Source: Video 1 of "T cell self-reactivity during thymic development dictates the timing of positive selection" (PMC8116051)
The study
The authors compare developing mouse T cells (thymocytes) carrying transgenic T cell receptors (TCRs) that differ in reactivity to self, and follow their signalling and maturation during positive selection, partly in living thymic slices.

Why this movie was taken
It is a single-cell example for the TG6 receptor, used as the low self-reactivity model; a companion movie shows OT-1, the high one. Preselection TG6 thymocytes were loaded with the ratiometric calcium dye Indo-1LR, placed on selecting thymic slices and imaged by two-photon microscopy at 6 hr. Left: maximum z-projection, calcium-high signal magenta, calcium-low signal green. Centre: ratio of calcium-bound to calcium-unbound dye signal as a heatmap (red high, purple low). Right: plot of the cell's calcium ratio (red) and speed (black dotted, averaged over two intervals) against time point. One frame per 10 s for 10.3 min. Scale bar 10 µm.

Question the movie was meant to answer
How do calcium level and movement of a TG6 thymocyte vary over time in a selecting slice?

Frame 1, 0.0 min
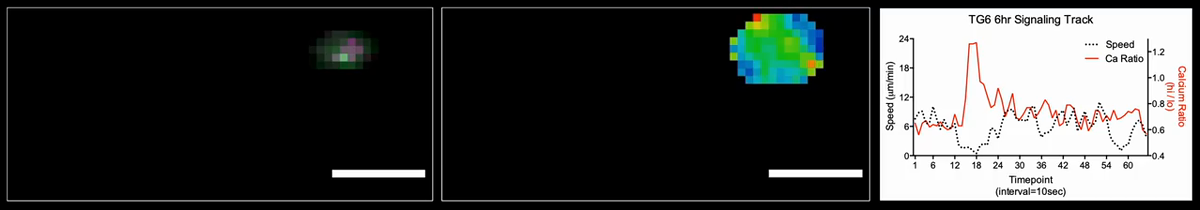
The system is a single TG6 thymocyte, an immature T cell that has not yet been selected, crawling among the unlabelled stromal cells of a living thymic slice. Such cells normally migrate through the cortex, testing their TCR against self-peptide–MHC, largely on cortical epithelial cells. In other work, sufficient engagement acts through Lck, ZAP-70 and PLCγ1 to release calcium from the ER, and store-operated channels then sustain the rise. Calcium activates calcineurin–NFAT, which supports positive selection, and it can also slow the cell, prolonging contact with the presenting cell. The experiment asks how often and how long a weakly self-reactive receptor triggers this response, and whether movement changes with it.

At the start the thymocyte appears to be near resting calcium: Indo-1 gives low-to-middling ratios over most of the cell, and the plot begins at about 0.65. Scattered high values at the rim probably reflect noise where dye signal is weak rather than local signalling. One image cannot show motion, but the plotted speed begins at roughly 7 µm/min, consistent with a motile, scanning cell. The plot already displays the whole track, including one brief calcium peak near timepoints 16–18 coinciding with near-arrest; the cell images have yet to show it.

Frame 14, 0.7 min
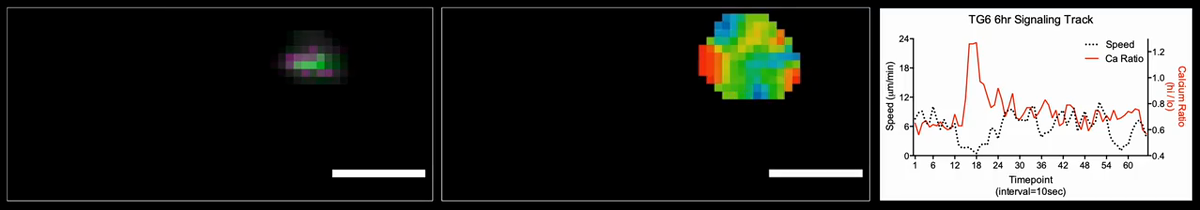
The thymocyte is crawling steadily without mounting a calcium response, as expected of a cell still scanning for ligand. It advances about 3–4 µm in one fairly consistent direction, moving a little at each step. That is roughly 5–6 µm/min in projection, somewhat below the 7–9 µm/min plotted for these first timepoints, possibly because the projection hides movement in depth. Such progress probably reflects actin-driven extension at the front and myosin II contraction behind, although neither is labelled.

The cell-averaged Indo-1 ratio stays near 0.55–0.7, so any TCR contacts made here are too weak or too brief to cause a detectable global rise. High-ratio patches appear at the trailing side, the leading side or both, and change places between successive timepoints. They sit where dye signal is weakest and are not matched by a rise in the average, which supports noise over a stable signalling contact, though tiny local calcium events cannot be excluded.

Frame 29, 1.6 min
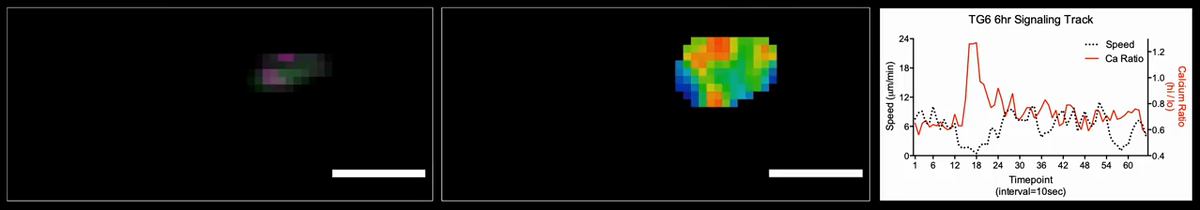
The thymocyte moves forward in one extend-and-retract cycle, still without a global calcium response. Its front advances about 2.5 µm by 1.1 min while its rear lags, so the cell stretches and flattens. The front then holds its place and the rear draws in by a similar distance, leaving the cell shorter again. This order fits actin-driven protrusion followed by myosin II–dependent contraction of the rear, though neither is labelled. Net progress is only about 3 µm, again less than the plotted 6–10 µm/min, so some movement may be in depth.

The high Indo-1 ratio at the front disappears within one timepoint, and that front then reads low for several timepoints, so it was not a stable signalling contact. More high-ratio patches appear by the end, but the plotted average stays near 0.6–0.65, arguing against the start of a calcium rise. The halted front could be an ordinary pause or the beginning of a contact; these frames cannot tell which.

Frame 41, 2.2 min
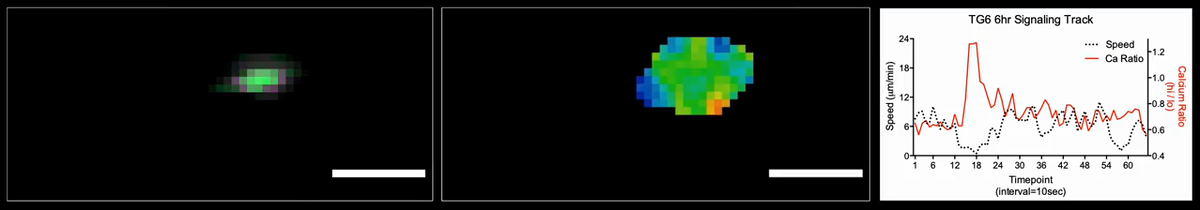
The thymocyte resumes crawling, so the halted front seen earlier was probably an ordinary pause rather than the start of a lasting contact. Its front advances about 4 µm and its rear follows by about 2.5 µm, roughly 4–5 µm/min, and it keeps this pace up to 2.2 min. By the end, a thin process reaches ahead of a rounder, thicker body, as expected if actin-driven protrusion is exploring new stroma while the body is pulled in behind.

No cell-wide calcium response is visible yet. The plotted average touches 0.7 for one timepoint near 1.9 min, then returns to about 0.63. The high-ratio patches fade, most of the cell reads low to middling, and calcium-unbound Indo-1 brightens in the body. The front reads high at 1.9 min but low by 2.2 min, which again argues against a stable local signal.

The plot has already dropped to about 2 µm/min although the cell is still advancing. Plotted speed is averaged over two intervals and probably includes movement that follows each timepoint, so it does not show that the cell stopped before calcium rose.

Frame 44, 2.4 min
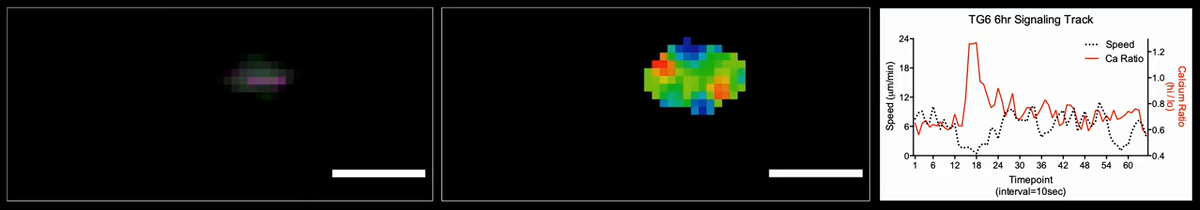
The thymocyte stops advancing and its calcium response begins in the same 10 s step. Its thin forward process draws back by nearly 1 µm, its rear draws in by about the same amount, and its centre hardly moves, after a steady 4–5 µm/min up to 2.2 min. A TCR–ligand contact that triggers both calcium entry and a stop signal would explain this; the presenting cell is unlabelled, so no contact can be seen.

Calcium-unbound Indo-1 dims sharply while the calcium-bound signal becomes relatively more prominent along the cell's middle, and ratios edge upward there. The plotted average is already on its steep climb, near 0.9. The heatmap still reads mostly middling and its two high-ratio patches resemble earlier ones that came and went, so this image alone would be weak evidence. Both dye signals dim, so some movement in depth is likely.

At this sampling, stopping and calcium cannot be put in order. In other work on thymocytes meeting a negatively selecting ligand, calcium influx and stopping occurred together and peaked in under 30 s (PMC3660248).

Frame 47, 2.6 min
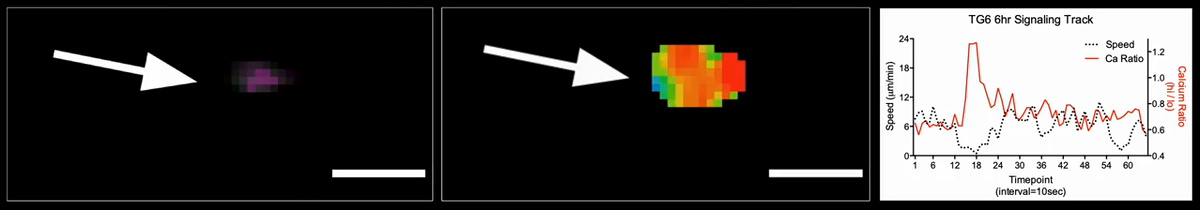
The thymocyte now fires a cell-wide calcium response. Within about 10 s, Indo-1 ratios go from mostly middling to high across nearly the whole cell, with only one end still low to middling. Unlike the earlier scattered patches, this rise is matched by the plotted average, which has climbed from about 0.6 to about 1.25 over roughly 20 s, passing about 0.9 at 2.4 min. Calcium-unbound dye almost disappears while the calcium-bound signal remains, though dimly. Overall dimming could reflect movement in depth, but the ratio largely corrects for that.

Such speed fits IP3-triggered release from the ER, probably followed by store-operated entry. A TCR–self-ligand contact is the likely trigger, although no presenting cell is visible.

The cell stays in place and looks slightly smaller and more compact, with plotted speed below 2 µm/min. The halt at 2.4 min therefore looks less like a routine pause and more like part of a signalling stop. Because the halt and the calcium climb appeared in the same step, calcium could have helped to start the stop, or both could follow from one TCR contact.

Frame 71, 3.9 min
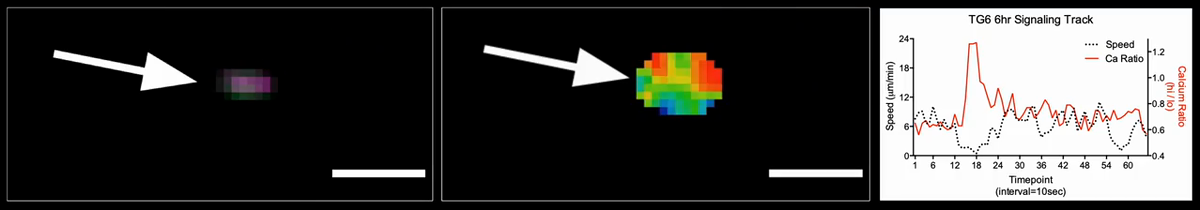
The thymocyte holds a cell-wide calcium rise for only about 20–30 s, then begins returning toward rest. Indo-1 ratios are highest through 3.0 min, when the plot peaks near 1.25 and speed falls below 1 µm/min. By 3.2 min the cell's middle reads middling again and calcium-unbound dye reappears, matching the plotted drop to about 0.95. A fall this fast suggests that ER release and calcium entry have weakened while SERCA and plasma-membrane pumps clear calcium. TCR signalling has probably waned, as might be expected of a weakly self-reactive receptor, though one cell cannot show that.

Recovery is interrupted: the average eases to just under 0.8 by 3.7 min, then rebounds to about 0.9 at 3.9 min, when high ratios reappear over much of one side and unbound dye dims again. This small rise may be residual release or entry, though high-ratio patches mainly in dim regions remain weak evidence for where it occurs.

The cell barely moves while calcium falls, then shifts slightly, about 2 µm overall. Plotted speed starts to recover, to about 5 µm/min, and dips to about 4 at the rebound. The stop therefore spans the calcium peak, and motility recovers only after calcium has dropped.

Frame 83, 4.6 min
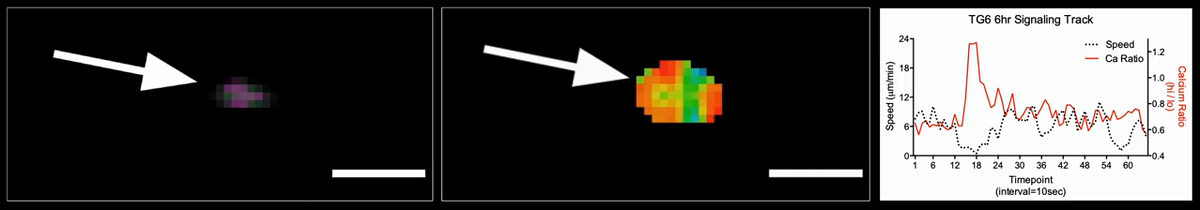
The thymocyte's calcium settles from its 3.9 min rebound, then rises briefly a second time, while its motility recovers. Indo-1 ratios fall to low-to-middling across most of the cell by 4.1–4.5 min, and calcium-unbound dye reappears, as the plotted average drops from about 0.9 to 0.7 and then begins to edge up. At 4.6 min, much of the cell reads high again and the average reaches nearly 0.9. Because the average rises too, this is better supported than the shifting patches, but it is only about a quarter of the main rise. It could be residual ER release or entry from fading TCR signalling, or noise from dim dye.

Plotted speed climbs from about 4 to about 9 µm/min, close to its scanning rate, yet the cell shifts only about 1 µm in projection, so most of this travel is probably in depth. This second rebound coincides with fast movement, so a small calcium bump does not evidently stop this cell, unlike the larger response.

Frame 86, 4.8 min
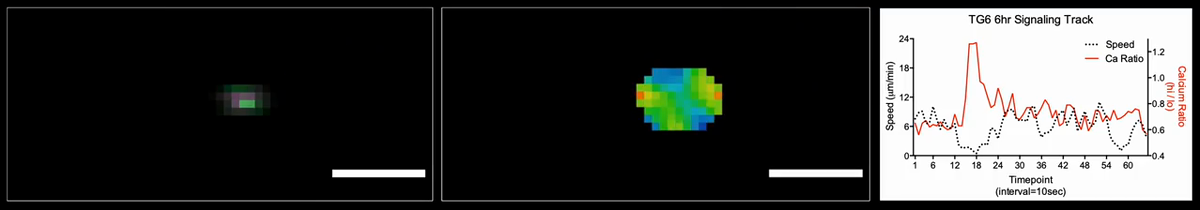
The thymocyte ends its small calcium rebound within about one timepoint and returns to near-resting calcium. Indo-1 ratios fall from high across most of the cell to low-to-middling, leaving only small high spots at its edges. Calcium-unbound dye brightens, and the plotted average drops from nearly 0.9 to about 0.7. This fits efficient clearance by SERCA and plasma-membrane pumps with little continuing ER release or entry, so the rebound was probably a last flicker of fading TCR signalling, or dim-dye noise, rather than a second response.

The authors' arrow also disappears here, which probably means they score the signalling event as over. If so, the event lasted about 2 min from the steep rise, although the peak itself took only 20–30 s.

The cell shifts by less than 1 µm while plotted speed stays near 8 µm/min, so some travel may still be in depth. Nothing suggests a renewed stop, as expected if the thymocyte has gone back to scanning.

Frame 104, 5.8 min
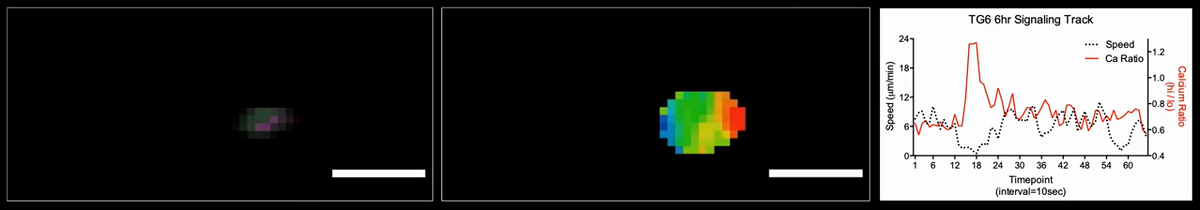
The thymocyte goes on crawling on a new heading and mounts no second cell-wide calcium response. Having held one direction before the signalling event, it now turns by more than a right angle in projection and moves about 3 µm, its rear following its front. Such reorientation is what a cell would show if it left the signalling site to scan elsewhere, although stromal guidance or an ordinary random turn would look the same. High Indo-1 ratios appear at the rear, then at the leading side at 5.4 min, vanish there by 5.6 min and return at 5.8 min. Such flicker in dim dye again argues against a lasting signalling contact at the front.

The plotted average wavers between just under 0.7 and nearly 0.8, so calcium stays slightly above its earlier 0.6. Weak residual entry or brief TCR contacts could explain this, as could noise from the fading dye.

Plotted speed peaks near 10 µm/min around 5.5 min and has begun to fall by the end, with calcium still near 0.74, so nothing yet separates this slowing from a routine pause.

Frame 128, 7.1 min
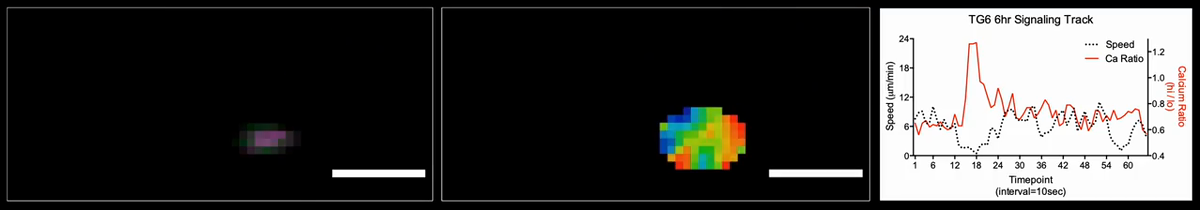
The thymocyte slows, makes a small calcium rise and then returns to scanning, and no second signalling event starts. The plotted average climbs to about 0.83 at 6.0 min, just as plotted speed bottoms near 4 µm/min, which could be a weak echo of the earlier stop. It then eases to about 0.63 by 6.7–6.9 min, when most of the cell reads low to middling. Near-resting calcium is therefore recovered at least briefly, so the slightly raised level noted at 5.8 min was probably fluctuation rather than a fixed new set point.

By 7.1 min the average is back near 0.8 and calcium-bound Indo-1 is more prominent, with high ratios at one end. This may be a brief sub-threshold TCR contact, though dim-dye noise would look similar and it remains far below the main peak.

The cell barely moves until 6.2 min, rounds up somewhat by 6.4 min, then elongates and shifts only about 1.5 µm, while plotted speed recovers to about 9 µm/min before dipping to about 6. Much of that travel is probably in depth. The second small rise comes during faster movement than the first, which weakens the idea that such rises slow the cell.

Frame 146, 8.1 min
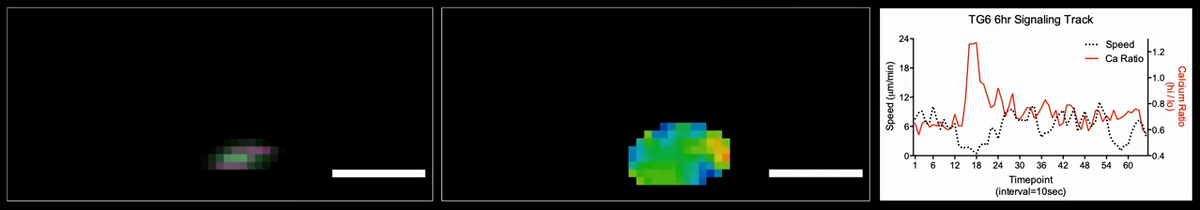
The thymocyte lets the small calcium rise seen at 7.1 min lapse and crawls on, so that rise did not develop into a signalling stop. The heatmap already reads low to middling throughout at 7.4 min, but the plotted average is still near 0.75 there and reaches about 0.6 only by 7.8 min, so single heatmaps of dim dye are an uncertain guide. A partial uptick at 7.9 min, mostly in the rear half, reaches about 0.7 and fades by 8.1 min. These small changes could be brief TCR contacts that never reach the threshold for full ER release, or simply dim-dye noise.

The cell shifts only about 1 µm until 7.6 min, then extends its front by about 1 µm before its rear follows, ending longer and about 3 µm further on. It has turned back toward roughly the heading it held before the signalling event. Actin-driven protrusion followed by rear contraction probably drives this. Plotted speed swings between about 5 and 10 µm/min with no arrest.

High ratios recur mainly toward the rear, although they vanish at 7.4 min. A modest rear calcium bias is possible, but they give little support for ligand sensing at the front.

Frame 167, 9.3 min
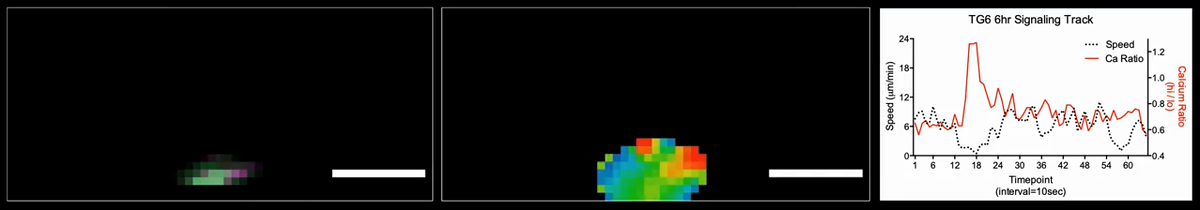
The thymocyte begins to slow without firing a second calcium response. Plotted speed rises to about 11 µm/min near 8.6 min, then falls to about 3 by 9.3 min, approaching the level around the main calcium peak. This time the Indo-1 average stays around 0.6–0.75. Slowing alone therefore does not predict a response in this cell. It may reflect a TCR contact too weak to trigger full ER release, an obstacle in the stroma, or an ordinary pause.

The cell is not visibly arrested yet. It shortens around 8.5 min, then elongates, with its front advancing about 2.5 µm from 8.9 to 9.3 min and its rear following. The plot's two-interval averaging probably makes its slowing appear early, and clipping of the cell at the image edge limits the comparison.

High ratios switch to the front at 8.7 min while the rear reads low, appear at the rear from 8.9 min, return to the front at 9.2 min and are at the rear again by 9.3 min. That alternation removes the support for a steady rear bias; brief local rises remain possible, but the patches lie mostly in dim dye.

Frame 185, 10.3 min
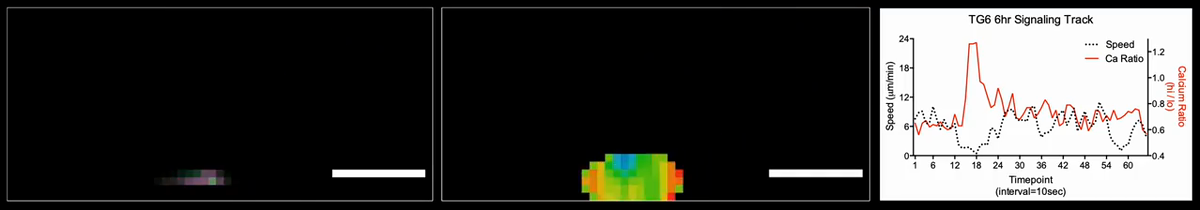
The thymocyte completes a second near-arrest and begins moving again, without firing another large calcium response. From 9.5 to 10.0 min its outline hardly shifts, and plotted speed bottoms near 1 µm/min, almost as low as at the calcium peak. The slowing at 9.3 min was therefore a real pause, yet the Indo-1 average stays around 0.7–0.75. Either this was a mechanical pause, or TCR contact was too weak for full ER release; stopping alone does not show signalling.

One side draws in about 2.5 µm in small steps while the opposite side advances about 1.5 µm, probably by rear contraction and renewed protrusion, as plotted speed recovers to about 6–7 µm/min. High ratios at both ends at 10.3 min occur in dim, edge-clipped dye, and do not establish a new response.

Across the track, this TG6 cell gives one brief large calcium event with arrest, amid mostly near-resting calcium and variable motility.

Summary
A preselection TG6 thymocyte crawls through selecting thymic stroma, where its TCR can test self-peptide–MHC; Indo-1 reports whether contacts raise calcium. From 0 to 2.2 min the cell scans in extend-and-retract cycles, at roughly 6–10 µm/min plotted until 1.9 min and 4–6 µm/min in projection, with calcium near 0.6. By 2.4 min it has stopped in projection and calcium is already climbing; by 2.6 min nearly the whole cell is high, at about 1.25, a rise of about 20 s. Known TCR biology suggests IP3-triggered ER release, probably with store-operated entry. The peak lasts 20–30 s while the cell is almost arrested. Calcium then falls, presumably through SERCA and plasma-membrane pumps as signalling wanes, with small rebounds at 3.9 and 4.6 min. Motility recovers during this decline, and the cell leaves on a new heading. It then scans with calcium mostly at 0.6–0.8. It nearly stops again around 9.3–10.0 min without a large calcium rise, and is moving again by the end.

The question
Calcium stays mostly near rest, apart from one large rise, with a 20–30 s peak inside an event of about 2 min (2.6–4.6 min). Plotted speed varies between about 0.5 and 11 µm/min. It is lowest at the calcium peak and recovers as calcium declines. The later pause shows that stopping can occur without a large response. For this cell, the movie answers clearly at the level of the plotted averages; the frames at 2.2–3.9, 4.6 and 9.3–10.3 min are the key evidence. The companion OT-1 cell holds high calcium longer, with its event marked for nearly 4 min, and other work links signal duration to self-reactivity (PMC11232887). For TG6 cells generally this movie answers only partly: it is one selected track, with no presenting cell visible, dim dye, and depth movement hidden by projection.

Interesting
1. Stopping and the calcium rise begin within the same 10 s step. The plot shows speed falling 20–30 s before the peak, but the cell still advances at 4–5 µm/min until 2.2 min, so that lead probably comes from two-interval averaging. Other thymocytes, meeting a negatively selecting ligand, also stopped and raised calcium together (PMC3660248). Confidence is moderate, because movement in depth is hidden. Faster three-dimensional imaging, with calcium buffered or MHC blocked, would test whether calcium causes the stop.

2. The second near-arrest, at 9.3–10.0 min, lacks a large calcium response. It could be weak TCR engagement, adhesion or a stromal obstacle. The dissociation is fairly secure; its cause is unknown. Labelled stroma and non-selecting slices would show whether such pauses need ligand.

3. After the peak, calcium shows small rebounds, to about 0.9 at 3.9 and 4.6 min and 0.83 at 6.0 min, during both slow and fast movement, and often sits slightly above its earlier level. Residual store-operated entry or brief TCR contacts might explain this. Confidence is low, since dye dims and noise could contribute. A brighter genetically encoded sensor, with store-operated channel inhibition, would test it across many cells.

